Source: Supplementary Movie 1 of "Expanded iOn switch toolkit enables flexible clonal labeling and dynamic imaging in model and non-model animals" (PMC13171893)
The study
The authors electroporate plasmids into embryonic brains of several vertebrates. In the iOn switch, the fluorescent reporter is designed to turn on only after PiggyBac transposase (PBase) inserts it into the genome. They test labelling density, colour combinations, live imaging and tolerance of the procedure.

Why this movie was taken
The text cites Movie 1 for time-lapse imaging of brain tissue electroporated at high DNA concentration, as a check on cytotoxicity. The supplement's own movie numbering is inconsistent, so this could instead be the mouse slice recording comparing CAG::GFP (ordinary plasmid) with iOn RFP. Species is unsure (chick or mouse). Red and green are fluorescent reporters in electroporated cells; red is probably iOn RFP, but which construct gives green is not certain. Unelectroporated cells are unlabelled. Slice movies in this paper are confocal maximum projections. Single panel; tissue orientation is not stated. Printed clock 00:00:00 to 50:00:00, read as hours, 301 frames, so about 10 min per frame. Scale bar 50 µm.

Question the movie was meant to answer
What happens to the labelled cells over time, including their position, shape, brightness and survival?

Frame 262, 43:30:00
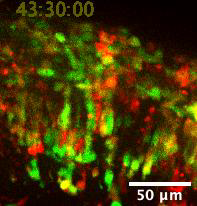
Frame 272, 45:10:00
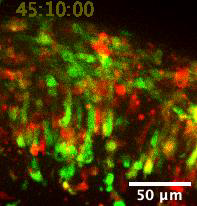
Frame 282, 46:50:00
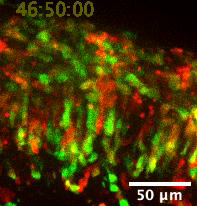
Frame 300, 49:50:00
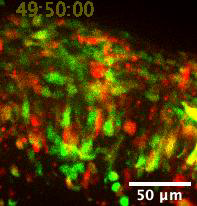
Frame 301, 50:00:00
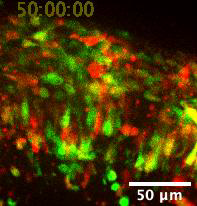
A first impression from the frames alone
Late compact specks carry RFP but almost never GFP. Seen: from about 44 h, several compact RFP bodies a few micrometres across gather in the sparsely labelled zone. Matching GFP-only specks are rare, although GFP cells are just as common. Established: many red fluorescent proteins keep fluorescing in acidic lysosomes, while common GFPs are quenched there. Inference: the specks may be lysosomal remains of electroporated cells inside unlabelled phagocytes or inside the labelled cells themselves, including cells that once carried both reporters. If so, GFP counts would understate death, and the reporter pair would act as an accidental record of digestion. RFP aggregation or greater death of RFP cells could look the same.

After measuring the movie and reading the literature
Smallest bodies in brain slice are mostly red
In one slice of embryonic brain, probably chick, with red and green cell-sized blobs about equally common, narrow bright spots inside the wall were detected far more often in red than in green; why is untested.

What is not tested comes first. Nothing here marks lysosomes, phagocytes or dying cells, so the cause of the red specks is open. The one check the files allow, dual-colour bodies turning red, went the other way: 36 tracks ended green-dominant and 19 red-dominant, though that set is mostly larger bodies.

The movie follows electroporated cells in a slice of brain wall for 50 h. Fig. S4 assigns Movie 1 to chick carrying iOn TQ2, YFP and RFP, so the green is most likely YFP, and the methods give mCherry settings for RFP.

Seen: in the last 37 frames the wall gave about 164 narrow red detections against 12 green, while cell-sized blobs were balanced at 24.4 and 28.2 per frame. In the sparse zone right of the column it was about 38 against 0. These are detections in one field, with bodies counted repeatedly. Injected green spots are found as readily as red, and swapping the colours before re-compression moves the excess with the signal, although absolute counts change with compression.

Several measurements narrow the claim. Only 59% of small red wall spots lack green, and on raw intensities the red-only share is 55% in small and 44% in broad red objects; the single-colour label itself favours red. The bias is present from the first 75 frames, with a red-only ball in frame 1. The left zone has almost none late, and the bottom zone is even, 0.73 against 0.70.

Inferred: acid-resistant RFP outlasting YFP in digested remains is chemically sound. epHero uses mCherry and EGFP to report exactly this in engulfed corpses, and mRFP accumulates in lysosomes where GFP is degraded. But a bright yellow body vanished without a red stage, and the right-hand cluster arises in a green-poor area that already held red-only cells, so fragmentation of those cells needs no quenching. Aggregates also remain possible. Movie 2 does not reproduce the late dependence of colour share on size.

The paper uses Movie 1 to argue that death is rare, with 96.6% viability over a labelled 24 h, and the passages and figures examined do not mention coloured specks. The result is a modest caution: in this movie, small red-only bodies should not be taken for cells without further evidence. A LAMP1 or phagocyte stain, bafilomycin and a fluorophore swap would decide the cause.

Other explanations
1. Local death or fragmentation of RFP-only cells, no green loss (about 30% overall, about 50% for the right-hand late cluster). FOR: that zone is green-poor and held red-only elongated cells near which compact red bodies later appear. AGAINST: does not explain the wall-wide count bias when broad red and green are equal.
2. RFP aggregates or inclusions in living cells (about 18%). FOR: red proteins commonly used in neurons can aggregate (abstract PMC9278655). AGAINST: several bodies are isolated and mobile; mCherry is usually monomeric (established).
3. Thin processes, cell tips or sections in a projection with 10 µm z-steps (about 8%). FOR: frames 193-198 show a red spot at the tip of a thin red process. AGAINST: should affect green alike.
4. Imaging, display or compression artefact (about 4%). FOR: counts vary strongly with compression. AGAINST: swap and injection tests. Raw stacks are unavailable.

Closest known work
Nearest: PMC11024195 (opened), epHero: an mCherry-eGFP fusion in apoptotic cells turns red-dominant in acidic phagosomes, including in microglia. Same principle and red protein; differs in being a deliberate fusion with acidification controls. What is left as new is only the unreported count bias among small bodies in one multicolour electroporation movie.
PMC9385206 (opened): mRFP accumulates in lysosomes while GFP is degraded; cultured cells.
PMC7612538 (opened): CharON; GFP quenches and a red sensor brightens in phagosomes in live fly embryos.
PMC6325556 (opened): ventricular plasmid DNA redistributes embryonic mouse microglia; no red-only debris in passages read.
PMC5998590 (search result only): in utero electroporation causes cell death and alters microglia.
PMC9278655 (search result only): red protein aggregation in neurons.

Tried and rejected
First spot counts mixed cells with specks and showed only a modest bias; a strict size class with a broad-blob control was then used, so the size cut-off was chosen after seeing data. Onset at 44 h, symmetry on both flanks and a purely compression-based origin were tested and rejected. Automatic colour tracks went against a yellow-to-red change. The early-ball tracker switches target, so no speed is claimed. The median-of-3 test crashed and was not used.

